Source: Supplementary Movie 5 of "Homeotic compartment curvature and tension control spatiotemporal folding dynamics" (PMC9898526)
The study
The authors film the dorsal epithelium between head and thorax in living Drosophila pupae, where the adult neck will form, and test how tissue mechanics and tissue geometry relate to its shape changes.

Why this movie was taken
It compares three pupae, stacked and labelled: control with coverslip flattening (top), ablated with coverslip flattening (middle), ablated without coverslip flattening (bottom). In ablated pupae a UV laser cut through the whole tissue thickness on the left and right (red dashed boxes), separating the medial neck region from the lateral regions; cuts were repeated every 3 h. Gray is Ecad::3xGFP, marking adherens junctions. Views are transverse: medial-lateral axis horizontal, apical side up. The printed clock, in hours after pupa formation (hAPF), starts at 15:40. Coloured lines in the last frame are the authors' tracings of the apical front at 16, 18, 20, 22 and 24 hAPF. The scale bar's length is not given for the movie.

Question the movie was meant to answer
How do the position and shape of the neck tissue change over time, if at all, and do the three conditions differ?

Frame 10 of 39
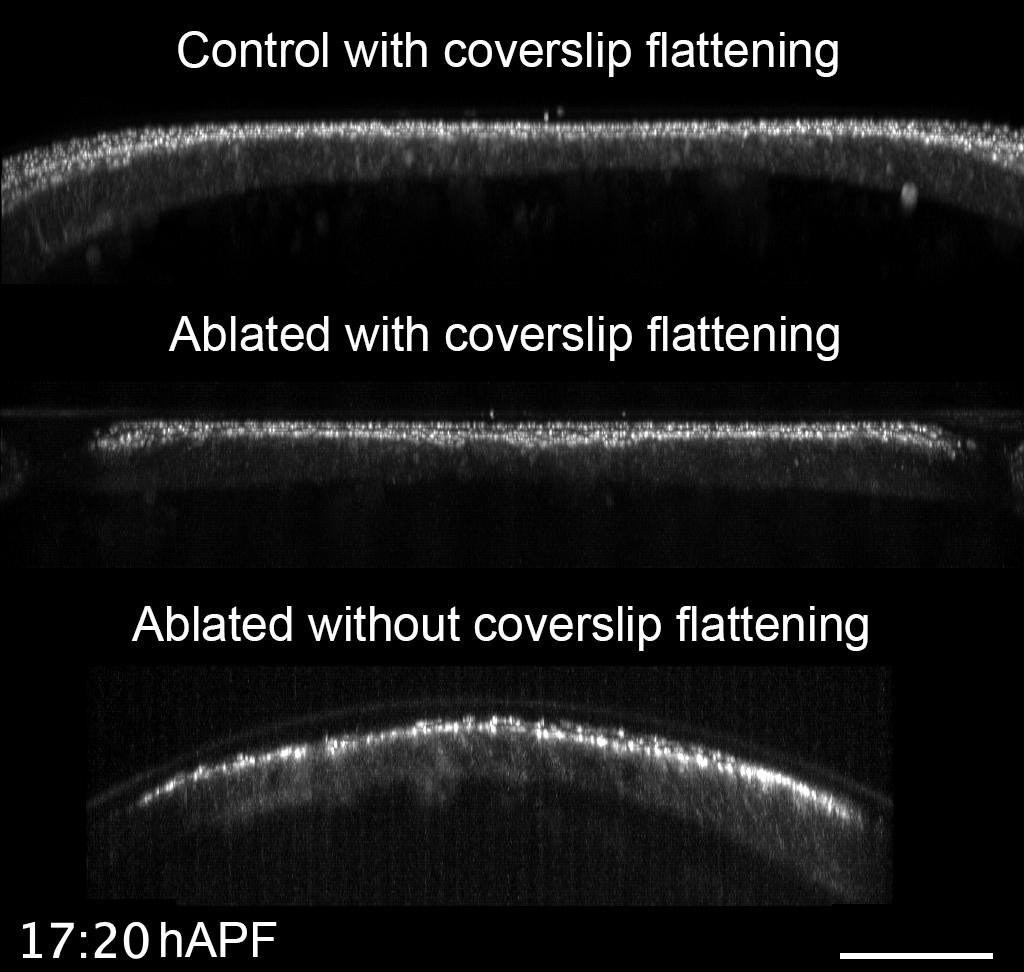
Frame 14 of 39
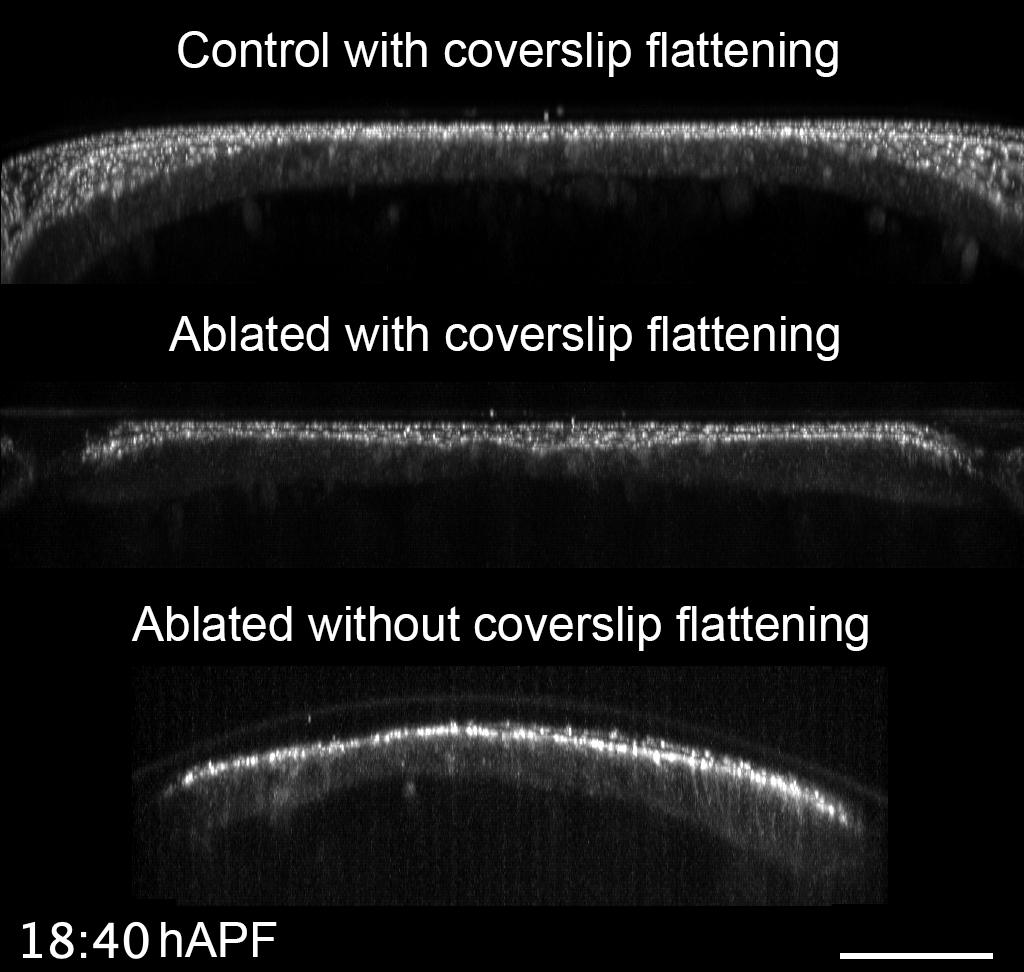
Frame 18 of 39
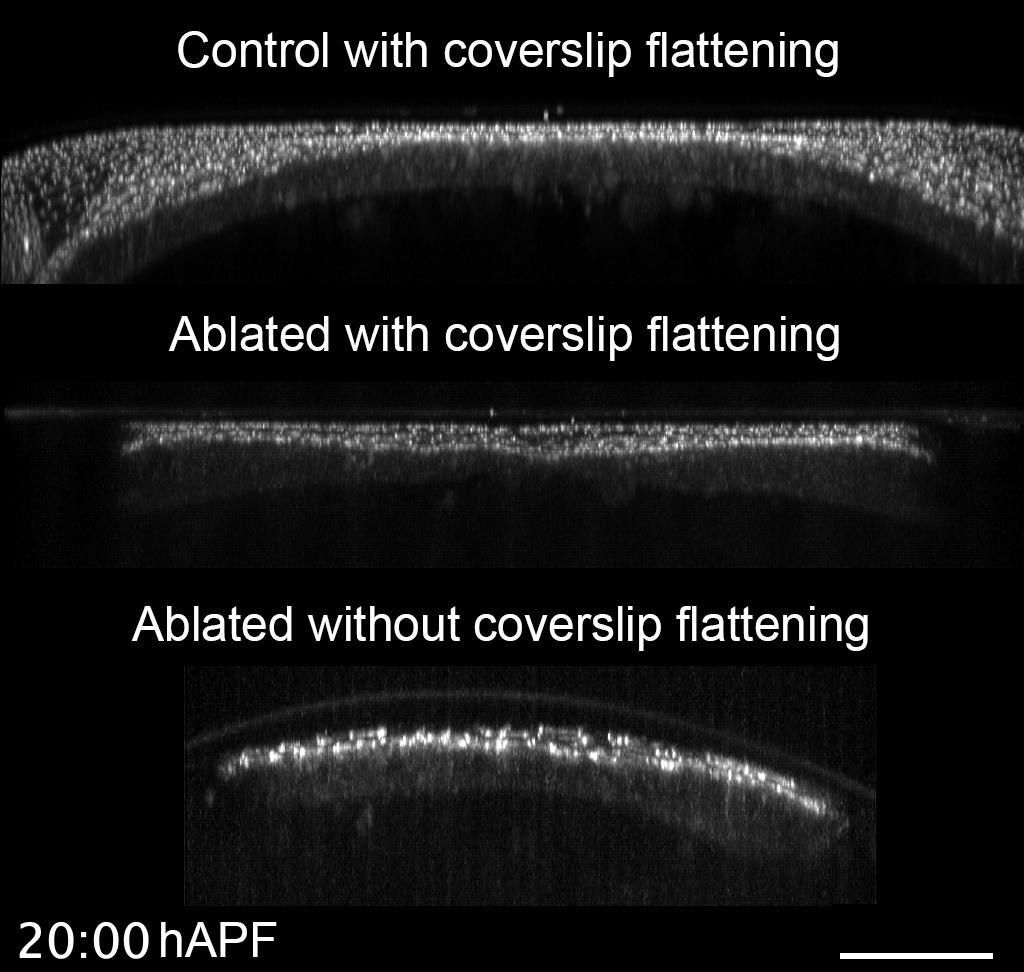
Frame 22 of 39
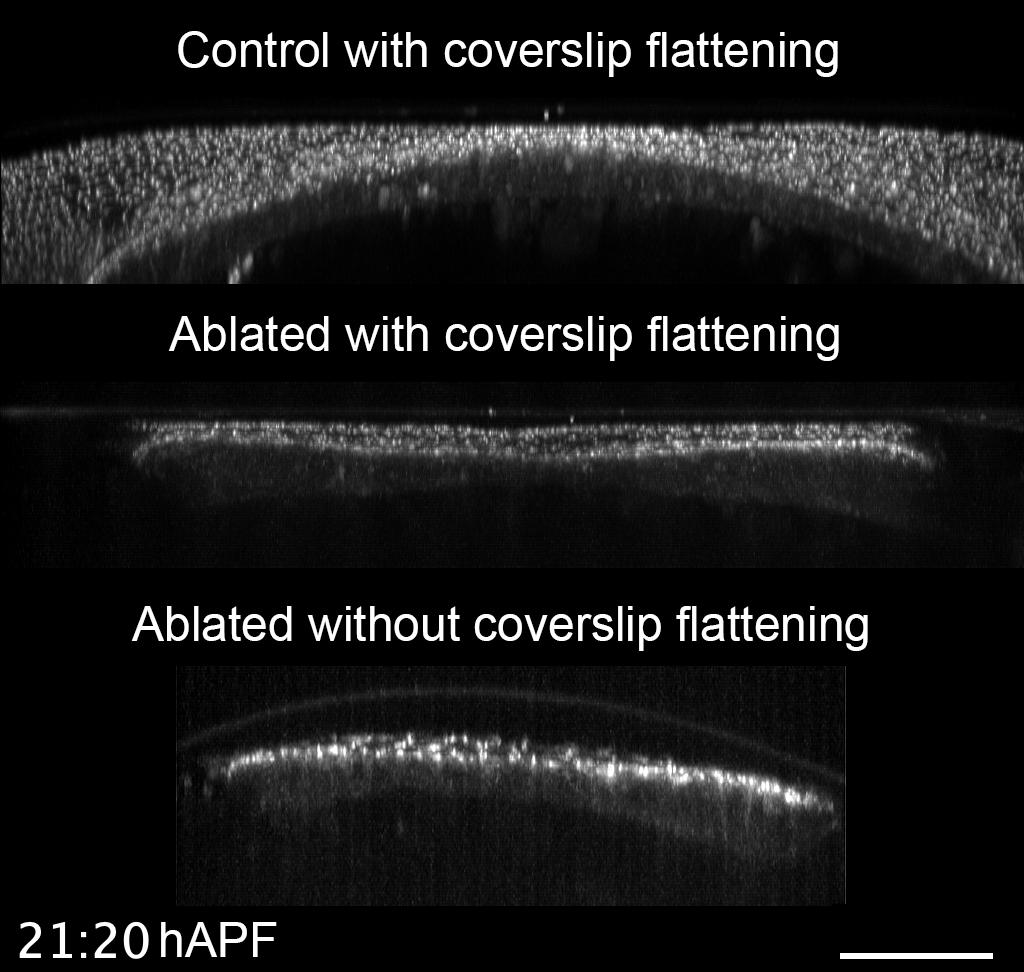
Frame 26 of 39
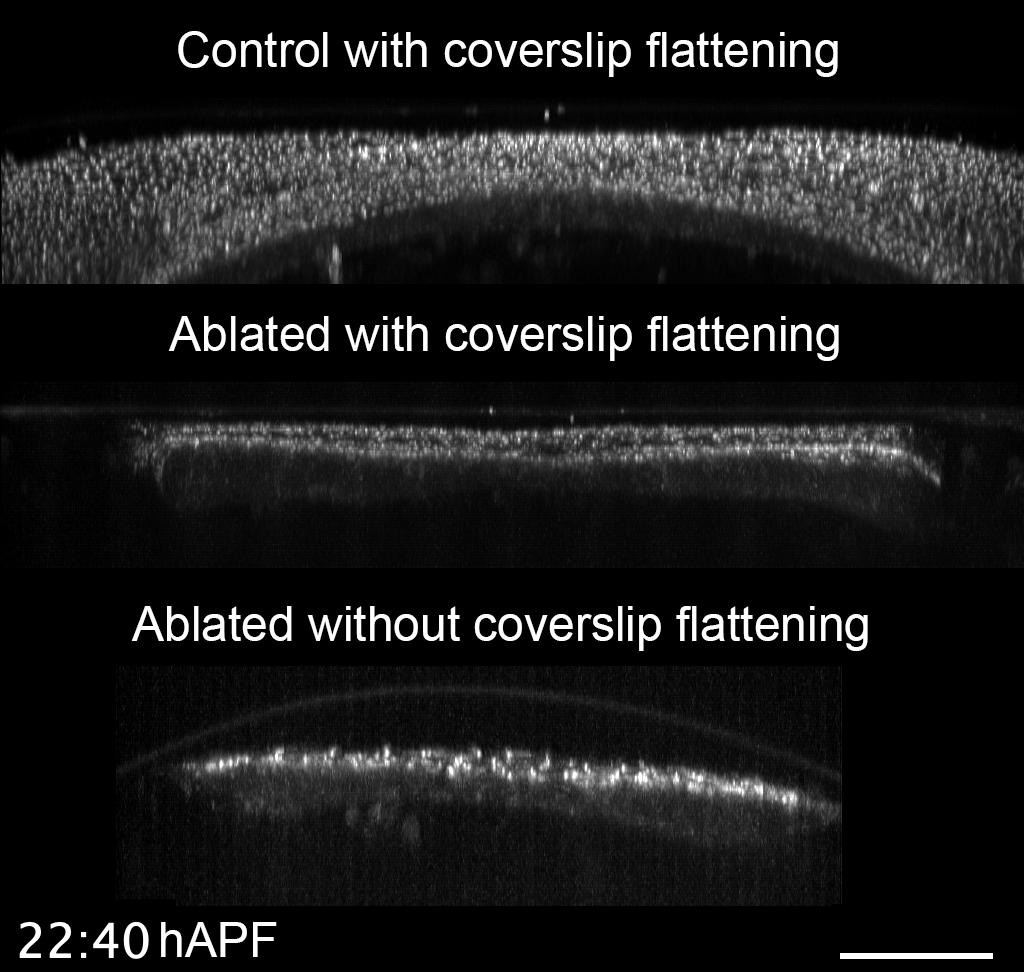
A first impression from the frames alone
The bend travels from both flanks to the midline like a self-propagating front. Seen: the junction between flat and inward-sloping tissue moves medially from both sides between 17:20 and about 21:20, and the midline sinks steadily only after the fronts have nearly met. The 18 and 20 hAPF tracings show sunken flanks around a remaining flat stretch. Inference: each newly bent region may supply the curvature through which tension bends its neighbour, a mechanical relay needing no chemical signal. Neither isolated piece shows this wave, which fits the need for curved flanks. A medial-lateral gradient in developmental timing is an alternative.

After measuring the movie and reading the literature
Neck fold bends from sides to midline
When a coverslip flattens the middle of a fly pupa's future neck, the curved sides sink first and the bend spreads inward until the two sides meet near the midline, something the source paper already plots and explains by tension acting on curvature.

The epithelium between fly head and thorax folds inward to make the neck. Under a coverslip its middle starts flat and its flanks curved. The first reader saw the bend move inward and suggested a mechanical relay.

What could not be tested comes first: no movie varies the flattened width, cuts one flank, or cuts late. Two measurements also came out against a pure relay, given below.

The movement is real in the one intact, medially flattened pupa. Its bright junction band sinks by 10 pixels at about 17:20 at the left border, 19:00 at x=260, 20:00 at x=380 and 21:40 at the midline, mirrored on the right, whatever the brightness cutoff (rho -0.97 to -0.98). The fronts move about 115 and 91 pixels per hour. The midline sinks only 2-4.5 pixels before 20:40 and fast afterwards. Movie 4 reuses this recording, so it is not a repeat. One independent, laterally flattened pupa also closes from both sides, and its last place to sink lies off the marked midline. That argues against a midline-centred timer as the main cause.

Against the relay: the one non-flattened pupa, curved throughout, still sinks flank-first, with a lag of about 1-2 h (rho -0.72 to -0.90). A weak timing gradient is therefore not excluded, though its middle starts about an hour earlier than under flattening. And the one isolated flat piece sinks from its middle outward (rho +0.75 to +0.79), no later than the intact middle, before stalling near 20-22 pixels against 75. Curved flanks seem needed for the large, fast sinking in these pupae, not for every first movement. The published averages for severed and intact flattened pupae do not differ significantly until about 21 h (Fig 7g).

The source paper already reports the main point. Supplementary Fig 11e plots curvature in 10 controls with arrows converging on the midline, and its legend notes 'propagation of curvature from lateral to the medial'; Supplementary Fig 1h shows the same order in depth. Supplementary Note 4 explains it as a property of curvature-driven movement. Apical tension and MyoII do not differ between flank and middle (Supplementary Figs 2e, 7c). One-sided flattening and two-sided severing were done (Figs 6, 7).

'Self-propagating' overstates a smoothing of curvature. A simple model fits onset but not late depth. The nearest other opened paper is a wave-free furrow in the embryo that runs outward by buckling (PMC9187723).

Verdict: observation correct, mechanism mostly that of the paper but not complete here, low novelty.

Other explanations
1. Medial-lateral gradient in timing or tension. For: the non-flattened pupa keeps a flank lead of about 1-2 h (rho -0.72 to -0.90, 1 pupa), although the paper calls its deepening homogeneous (N=11). Against: the middle starts about 1 h earlier without flattening (20:20-20:40 versus 21:20-21:40); in the laterally flattened pupa the last place is off the marked midline; in the isolated flat piece the order is reversed; apical recoil matches and basal recoil differs only briefly near 19-20 h, with medial higher (Supp Fig 2e,f). 15% as main cause, about 35% as a minor contributor. Part of the non-flattened lag could itself be unequal curvature or tracing noise.
2. Coverslip adhesion or friction with peeling. For: a peel would also travel inward. Against: one linear law with no discontinuity (Supp Note 3c), and the isolated flat piece lowers from its middle under the coverslip. 6%.
3. Imaging or projection artefact. Against: same result at all cutoffs, and the pattern changes with mounting. 1%.
4. Chemical or contractile relay. No MyoII difference with curvature (Supp Fig 7c); not tested in this movie. Under 3%.

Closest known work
PMC9898526 (source paper, opened): same tissue, same phenomenon, same explanation; nothing of the main claim is left as new. Left over: a front speed for one pupa, and the two single-pupa exceptions. PMC9187723 (Fierling 2022, opened at passages): the Drosophila ventral furrow propagates from the middle to the poles without a MyoII wave, through tissue-scale tension on a curved surface; same idea, opposite direction, embryo, buckling. PMC3350529 (not opened, title and opening only): curvature-controlled bone tissue growth by tensile elements. PMC9081377 (not opened): lateral ectoderm in mesoderm invagination, loosely related.

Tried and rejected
The first trace of the ablated panel was cropped through the bright band and was meaningless; redone. I sought repeats in Movies 1 and 4, but the control is reused. The curvature-flow fit is not decisive, because its ends were fixed to the data and late depth was under-predicted. My expectation that the non-flattened pupa would sink all at once was not met. I could not test different flattened widths, one-sided cuts or later cuts.

